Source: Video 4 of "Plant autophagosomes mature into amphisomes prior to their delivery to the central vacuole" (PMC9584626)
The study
Autophagosomes are double-membraned vesicles that carry cell material to the vacuole for recycling. The authors study CFS1, a FYVE and SYLF domain protein previously linked to autophagy, in Arabidopsis thaliana and Marchantia polymorpha, and ask where it sits and what it does.

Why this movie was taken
It is one of the time-lapse recordings following CFS1 together with an autophagy marker in living roots. Seedlings 5 days old co-express NBR1-GFP (green; NBR1 is an autophagy receptor, driven by its own promoter) and mCherry-CFS1 (magenta; UBQ promoter, in the cfs1-2 mutant background). They were kept in medium with 150 mM NaCl for 1 h to induce autophagy before imaging. Single merged panel, spinning disc confocal, both colours recorded at the same time by two cameras, one image per second for 60 s; clock printed at top right. Scale bar 5 µm. The file has many more frames than time points, so some are repeated.

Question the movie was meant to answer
How do the NBR1-GFP and mCherry-CFS1 signals behave over one minute, relative to each other and to the surrounding cells?

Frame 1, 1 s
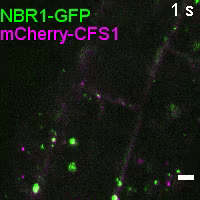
These are living Arabidopsis root cells. Thin cytoplasm, pressed between a large central vacuole and the wall, probably accounts for the faint mCherry-CFS1 haze along cell borders and the dark interiors. In work elsewhere, NBR1 binds ubiquitinated cargo and, through ATG8, ties it to the growing phagophore. The membrane closes into an autophagosome, which may first meet endosomal compartments before delivering its load to the vacuole. CFS1 binds PI3P, its SYLF domain also binds actin, and it has been placed on a subset of late endosomes (PMC5561093), so it could join these compartments directly or through a neighbour.

After an hour of salt, NBR1 is gathered into many discrete puncta, consistent with induced autophagy, though there is no unstressed cell for comparison. CFS1 marks only some of them: signals overlap or abut at a spot on the cross-border and at several along the side borders, including two large, very bright bodies on the lower left and right borders. Other puncta carry only NBR1 or only CFS1, perhaps different stages or, for CFS1, endosomes. A few NBR1 bodies reach about 2 µm; one is granular, with little CFS1, more like clustered cargo or several vesicles than one typical autophagosome.

One frame cannot separate true association from chance proximity. The next minute tests whether paired signals travel together.

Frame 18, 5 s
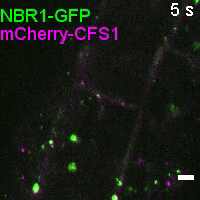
The cells are moving some of their autophagic bodies while holding others in place, and at least one NBR1–CFS1 pair moves as a unit. Along the left side border, the bright paired punctum shifts about 1.2 µm in 4 s, with CFS1 staying beside NBR1. That makes chance overlap less likely and favours CFS1 riding on, or being attached to, the NBR1 compartment. CFS1 lies on the same side of NBR1 here and in the stationary cross-border pair, by about 0.3–0.5 µm, and the wall haze is displaced in much the same sense, so the side-by-side look is probably in part a camera offset. The rounded large NBR1 body also moves about 1 µm; its CFS1 signal is only slightly above that of the granular body, too little to say that it carries CFS1.

The granular NBR1 body, the cross-border pair and the CFS1-only spots farther out hardly move, so the whole root is not drifting. Two small NBR1 puncta travel roughly 1.4–2.3 µm. Such uneven motion probably reflects local cytoplasmic flow or actin–myosin transport, with the still bodies tethered or confined. Shared flow could also carry close neighbours together, so longer tracks are needed.

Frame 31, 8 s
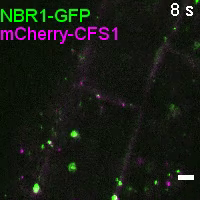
The NBR1–CFS1 pair on the left side border stays together over these 3 s, but it looks more like a small cluster than a single compartment. Around 6–7 s CFS1 is resolved between the brighter NBR1 punctum and a smaller one, and by 8 s the signals overlap more again. The brighter punctum shifts only about 0.4 µm and the smaller one stays put. The spacing of CFS1 from NBR1 changes by little more than the measurement allows, so slight jostling of neighbouring vesicles and a fixed camera offset both fit. Because the group barely travels, this adds little against shared flow.

The rounded NBR1 body advances about 1.2 µm toward the cross-border, mostly after 6 s, while the granular body below it stays put. Such stop-and-go motion probably reflects intermittent actin–myosin transport or local streaming. A CFS1-only spot moves about 1.8 µm along the border, away from the cross-border, and brightens as it arrives beside the cluster by 7 s; it has been carried there, and probably also came into better focus. It has no visible NBR1 and could be an endosome or an autophagosome carrying other cargo.

The cross-border pair remains joined and nearly still, consistent with tethering.

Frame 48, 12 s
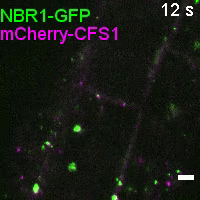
The cells keep CFS1 within the NBR1 cluster on the left side border while nearby bodies go their own way, which modestly weakens shared flow as the explanation. The bright NBR1 punctum shifts about 0.6 µm, and CFS1 remains between it and the smaller NBR1 spot, clearest at 10–12 s. A neighbouring NBR1-only punctum moves only slightly, and the CFS1-only spot beside the cluster wanders by about half a micrometre and dims, probably leaving focus. CFS1 could sit on one membrane or on a vesicle touching both NBR1 bodies; these are too close to resolve.

The rounded NBR1 body travels almost 2 µm toward the cross-border, fastest in the last second. Another CFS1-only spot, farther out, moves about 1.2 µm away from the cluster, mostly after 10 s, and dims, with no NBR1 visible. Such different paths suggest local transport, probably along actin or in separate cytoplasmic strands. The cross-border pair and granular body hold position, as expected if tethered or confined.

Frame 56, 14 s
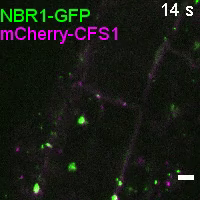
The cell is now carrying its large rounded NBR1 body faster. The body covers almost 3 µm toward the cross-border in 2 s, a little faster in the second half, while the granular body below it stays put. From 13 s a small NBR1 spot is resolved on the trailing side and keeps pace, suggesting a compound cargo rather than one vesicle. Actin–myosin transport or streaming in a cytoplasmic strand could drive motion at about 1.5 µm/s; plant organelles elsewhere average 0.6–1.5 µm/s, and a myosin-receptor compartment about 3 µm/s (PMC4591342).

Beside the left border above the corner, one small punctum runs over 4 µm the opposite way at a constant 2.2 µm/s, carrying both NBR1 and CFS1, with CFS1 clearest at 13 s. A fast mover on which both labels keep company is harder to explain by chance than a still pair. Its direction argues for separate local tracks, perhaps in neighbouring cells.

In the left-border cluster, the bright and smaller NBR1 spots draw into one elongated body containing CFS1. They may be closely apposed or rotating; fusion cannot be inferred. The cross-border pair remains joined and still.

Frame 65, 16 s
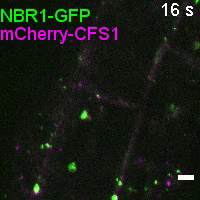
The cell keeps carrying its large rounded NBR1 body toward the cross-border, but at just under 1 µm/s, slower than in the previous interval. The small NBR1 spot still trails it and now shows CFS1 as well, more in proportion than the main body, so a small CFS1-bearing vesicle may be attached to a mass of NBR1 cargo. It has stayed with the cargo through changes of speed, favouring attachment over shared flow.

Beside the upper left border, the small NBR1–CFS1 punctum continues the opposite way, covering over 4 µm in 2 s. It still carries both labels at 15 and 16 s, when NBR1 is at its brightest. A straight run at a steady 2.2 µm/s fits actin–myosin transport or streaming, and CFS1 has stayed with NBR1 all along it, good evidence for real association.

On the cross-border, the CFS1 spot nearer the right corner disappears between 15 and 16 s, probably by leaving focus, while the NBR1–CFS1 pair beside it stays put. The left-border cluster shows separate spots again, supporting jostling or rotation rather than fusion. The granular body remains in place.

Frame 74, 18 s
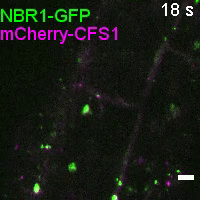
The cell keeps hauling its large NBR1 body toward the cross-border at about 1 µm/s, roughly 2 µm in 2 s, while the granular body below it holds still. After its earlier pauses and burst, this more even pace fits sustained transport along actin or in a cytoplasmic strand. The small trailing NBR1 spot is plain at 17 s but dimmer and tighter against the body at 18 s. The compound cargo has probably turned; the frames do not show a merger.

The fast NBR1–CFS1 punctum beside the upper left border stops dead: after a run at over 2 µm/s it shifts only about 0.3 µm in 2 s, next to the corner, and dims while CFS1 is still on it. So abrupt a halt suggests that it reached the end of a track, or was caught by a tether, rather than slowing with a general stream.

The left-border cluster swings into line with its NBR1-only neighbour, with the brighter punctum shifting about 0.4 µm and CFS1 still among its spots. Such pivoting without separation favours physical linkage. The outlying CFS1-only spot drifts independently by about 0.3 µm.

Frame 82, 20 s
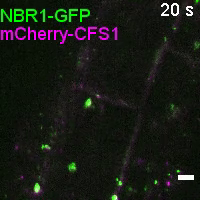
The cell keeps hauling the large NBR1 body toward the cross-border at about 1 µm/s, roughly 2 µm in 2 s. This extends the steady run seen since about 14 s and fits sustained actin–myosin transport or a streaming strand. A faint appendage still keeps pace on its trailing side, further support for one compound cargo, though CFS1 cannot be told apart on it now. The body's centre is about 3.7 µm from the stationary NBR1–CFS1 pair on the cross-border, and they have not made contact.

In the left-border cluster, the CFS1-containing NBR1 spots draw about 0.5 µm closer to the NBR1-only neighbour, until their signals touch. This could be tethering or continued jostling; it does not show fusion.

At the left corner of the cross-border, the compact CFS1-only spot fades into weaker, patchy signal by 20 s. Defocus is likelier than CFS1 release, though the frames cannot decide. The granular body remains in place.

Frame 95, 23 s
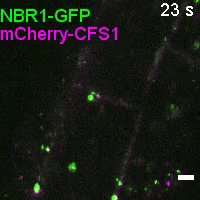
The cell brings its large NBR1 body to a near halt beside the stationary NBR1–CFS1 pair on the cross-border. The body moves about 1.6 µm by 22 s, then barely advances, ending with its centre about 2 µm from the pair. Its tapered profile becomes round between 21 and 22 s as a small NBR1 spot appears on the leading side, bridging much of the gap, while the trailing appendage is lost. The compound cargo may have turned, or a separate vesicle may have come into focus. The stop could mean docking, the end of an actin track or confinement near the wall; contact and cargo transfer are not resolved.

In the left-border cluster, the CFS1-containing NBR1 spots gather into one compact punctum by 22 s and draw away from the NBR1-only neighbour, which stays put. Their contact at 20 s was therefore brief, favouring jostling over stable tethering between those two, while CFS1 remains with its NBR1 partner.

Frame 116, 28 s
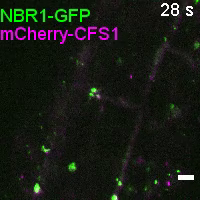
The cell keeps its large NBR1 cargo beside the cross-border pair, where it reorganises instead of travelling on. Its two NBR1 lobes shift together by only about 1 µm in 5 s, while signal gradually moves from the larger lobe to the smaller one, until the latter is brighter by about 27 s. Both lobes keep the same low proportion of CFS1, so neither takes it up while parked. A linked cargo rolling through the focal plane would explain the exchange of brightness, though exchange of material cannot be excluded. The CFS1-containing pair barely moves and stays distinct, so the cargo is parked next to it without visible fusion, perhaps docked or just confined.

The left-border cluster stretches toward its NBR1-only neighbour, becomes compact at 27 s and joins it again at 28 s, with CFS1 along one flank. Such repeated contact makes a loose tether or shared confinement more plausible than I suggested at 23 s.

A CFS1-only spot appears above the cross-border at 24 s, at near full strength within one second, and stays almost still, probably having entered focus; it carries no detectable NBR1.

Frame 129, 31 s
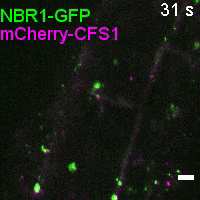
The cell sets its large NBR1 cargo moving again, and the cargo leaves the cross-border pair behind. The brighter lobe is still until 29 s, then moves about 1.8 µm in 2 s, widening its distance from the pair from roughly 2.3 to 3.1 µm. The NBR1–CFS1 pair stays in place with both labels, somewhat dimmer now that the bright cargo has moved off. The stop was therefore reversible, favouring a loose tether or brief confinement over fusion; renewed actin–myosin pulling or streaming probably freed the cargo.

The smaller lobe follows until 30 s, then is replaced by a faint haze between body and pair. It may have rolled out of focus or merged its signal with the main body; the frames cannot decide. The cargo now lies beyond the apparent line of the cross-border. Something this large would not cross a wall, so this border probably slants in depth or is a cytoplasmic strand.

The left-border cluster stays joined to its neighbour, strengthening the case for a loose tether there.

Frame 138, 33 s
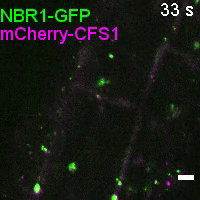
The cell keeps moving its large NBR1 cargo away from the cross-border pair at a steady 0.9–1 µm/s, nearly 2 µm in 2 s, widening the gap to roughly 4.6 µm while the NBR1–CFS1 pair stays anchored. The haze between them fades without being drawn into a bridge, so no lasting link is visible. A small spot with both NBR1 and CFS1, barely detectable at 31 s, now keeps pace on the cargo's leading side. It is richer in CFS1 than the main body, so CFS1 probably sits on a vesicle attached to the cargo rather than throughout it. The body dims at 33 s, so the compound cargo is probably turning or tilting out of focus.

Ahead of it, an NBR1 punctum sharpens, probably entering focus, and speeds up from about 0.5 to 1.6 µm/s. Along the upper left border, what may be one small punctum travels over 3 µm the opposite way, with strong CFS1 overlap at 32 s but mainly NBR1 at 33 s; its identity is uncertain. The CFS1-only spot seen since 24 s vanishes in place between 31 and 32 s; so sudden a loss is more like leaving focus than gradual CFS1 release. The left-border cluster stays joined.

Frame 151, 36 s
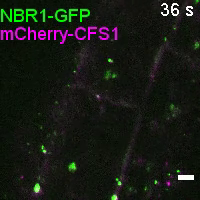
The cell keeps carrying its large NBR1 cargo away from the cross-border pair at about 1 µm/s, roughly 3 µm in 3 s, widening the gap to about 7.4 µm while the NBR1–CFS1 pair stays anchored. The leading spot keeps its spacing, which favours physical linkage, and gains NBR1 signal from 35 s as the main body becomes dim and patchy. Rolling through focus remains likelier than exchange. The spot's CFS1 is less evident by 36 s, but loss cannot be inferred.

The NBR1 punctum ahead slows, then appears to turn back about 1.8 µm toward the cargo in the last second. If it is the same punctum, simple one-way streaming is a poor explanation; actin tracks of opposite polarity or a local eddy would fit.

Along the upper left border, three small puncta move the opposite way, two by about 2 µm and one by over 4 µm. A shared route with uneven pulling is plausible. The left-border cluster pivots without separating, its CFS1 still on one spot.

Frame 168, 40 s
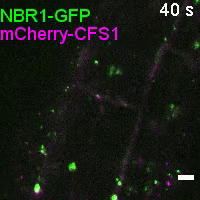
The cell moves neighbouring autophagic bodies by separate routes, and the NBR1 punctum ahead of the large cargo now makes this plainer. It travels sideways past the cargo at about 1 and then 2–2.5 µm/s until 39 s, then backs up about 1.2 µm, ending some 1.5 µm farther from the cargo than it began. CFS1 signal on it is clearest at 37 s, at the start of this run, and too weak afterwards to separate from the background on NBR1. A second reversal fits switching between actin tracks or a local eddy better than one-way streaming. Meanwhile the cargo slows to roughly 0.4 µm/s and heads the other way; its two lobes keep their spacing, further support for linkage.

Along the upper left border, one small NBR1 punctum runs about 5 µm and closes on another that nearly stalls, cutting their gap from almost 5 to 1 µm. Uneven pulling or tethering on a shared route would explain this; fusion is not seen.

The left-border cluster pivots into several spots, CFS1 remaining at one end. The cross-border NBR1–CFS1 pair stays anchored, and the granular body does not move.

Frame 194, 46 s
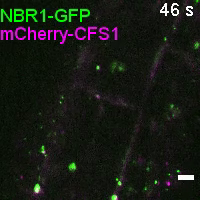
The cell keeps its two NBR1 puncta on the upper left border as separate travellers, so their near meeting at 40 s did not end in fusion. Both move about 0.6 µm/s in the same direction as before, draw within about 0.4 µm at 44 s, then separate to about 1.7 µm as the rear one nearly stalls. A third punctum ahead of them slows from about 1.3 µm/s to a crawl, with mixed NBR1–CFS1 signal at 41–42 s but mainly NBR1 afterwards. Uneven pulling or tethering on a shared route still fits; dimming or defocus could hide its CFS1.

The NBR1 punctum near the large cargo wavers, then ends about 1.7 µm closer to the cross-border, with CFS1 visible on one flank in several frames. The cargo drifts about 1.5 µm the opposite way, its lobes keeping their spacing, so one common stream does not carry both.

The cross-border pair, left-border cluster and granular body stay in place, with CFS1 still on the first two, which favours stable association.

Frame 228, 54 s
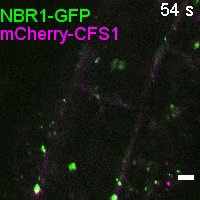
The cell sends the small CFS1-flanked NBR1 punctum near the large cargo on a detour, again without carrying the cargo along. The punctum jumps about 2 µm sideways between 47 and 48 s, pauses until 51 s, then moves about 3 µm by 54 s, away from the cross-border. CFS1 is plainest on it at 47 s and again at 52 s, so it probably stays attached, although it is hard to see in between. The cargo's two lobes shift less than 1 µm, so run–pause–turn motion along actin or a local eddy fits better than one shared stream.

On the upper left border, the rear NBR1 punctum is almost immobile after 47 s while its partner runs on. The partner leads by about 2.4 µm at 48 s, then covers a further 5 µm by 53 s, so the gap passes 7 µm. The earlier near meeting therefore left no lasting link: one body is held, and the other is carried on along the same border.

The cross-border pair and left-border cluster keep their CFS1, and the granular body stays put. A CFS1-only spot and a faint NBR1 spot appear near the pair at 54 s, probably entering focus.

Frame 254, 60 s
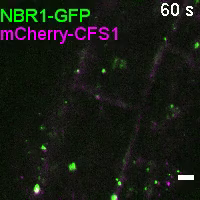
The cell shuttles the small CFS1-flanked NBR1 punctum back and forth before sending it toward the cross-border. It makes two out-and-back trips by 58 s, reversing every second in steps of about 1.3–2.1 µm, then runs 3 µm in 2 s. CFS1 stays visible on it in most frames, while the large cargo beside it drifts only about 0.5 µm. Retracing nearly the same line favours switching between opposed actin tracks, or a swaying strand, over the local eddy I suggested.

In the left-border cluster, a small NBR1 spot without clear CFS1 brightens beside the main body and moves about 1 µm away from it after 56 s, while CFS1 stays with the main body. Links within such clusters are therefore selective or loose. Along the upper left border, a faint spot sharpens at 58 s into a paired NBR1–CFS1 punctum and creeps about 0.5 µm toward the corner. Entry into focus is likelier than sudden recruitment.

The cross-border pair remains anchored with its CFS1, and the granular body stays still. Across the minute, CFS1 keeps company with a subset of NBR1 bodies, moving or parked, which supports real association. Vacuolar delivery and fusion were not resolved.

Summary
Salt-stressed root cells gather NBR1, the receptor that links cargo to autophagic membranes, into puncta and larger bodies. CFS1, which binds PI3P in vitro (PMC5561093), marks a subset of them. The cells handle these bodies very unevenly. One small NBR1–CFS1 punctum ran about 11 µm at a steady 2.2 µm/s (11–16 s) and stopped abruptly. One large compound NBR1 cargo travelled from 5 to 22 s, at about 1 µm/s from 14 s after a brief faster burst; CFS1 was clearest on a small spot riding on it (15–16 and 32–34 s). It halted beside a stationary NBR1–CFS1 pair on the cross-border (22–29 s), left it without visible fusion, and was over 20 µm from its start by 36 s before slowing and dimming. A smaller punctum with weak CFS1 ran, paused and reversed (36–60 s). Meanwhile the cross-border pair, the brightest NBR1–CFS1 bodies on the lower borders and the granular NBR1 body stayed put, and the left-border cluster pivoted, keeping its CFS1. Such motion probably combines actin–myosin transport, local streaming and tethering, none of which was tested. Closure of autophagosomes and vacuolar delivery were not seen.

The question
The movie answers this partly. It shows clearly that some NBR1 and CFS1 signals stay together, both on moving bodies (fast punctum, 11–16 s; left-border cluster, 1–14 s; more weakly the reversing punctum, 46–60 s) and on stationary ones (cross-border pair, all 60 s). Neighbouring bodies take different paths and borders do not shift measurably, so whole-root drift is excluded and shared flow is unlikely. Simultaneous recording excludes a delay between channels. The overlap is incomplete: NBR1-only and CFS1-only puncta coexist throughout. CFS1 lies about 0.2–0.5 µm to the same side of NBR1 on several pairs, and the haze along the steep walls is displaced in a similar sense, so side-by-side arrangements are probably in part a camera offset. On the large cargo itself the CFS1 signal is only slightly above that of the granular body and cannot be trusted. Which membrane carries CFS1, and what CFS1 does, remain open.

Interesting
1. The large cargo stopped beside the CFS1-bearing pair and then left (22–31 s). This could be reversible docking on another compartment, or mere confinement. I am unsure. Volume imaging with endosomal markers, counting stops against randomised positions, would test it.

2. The large cargo changed from a compact bright body to two dim, patchy lobes (23, 36, 60 s). Rolling or sinking out of focus is likeliest; loosening of a cluster is possible. Confidence is low. Fast z-stacks with ATG8, or correlative electron microscopy, would distinguish several vesicles from one cargo mass.

3. The granular NBR1 body stayed immobile for the whole minute while cargo beside it ran. The immobility is clear; its cause is not. It could be tethered, or held in still cytoplasm. Actin or myosin inhibitors would show whether transport is actively driven, and photobleaching would show whether the body exchanges NBR1 with the cytosol.

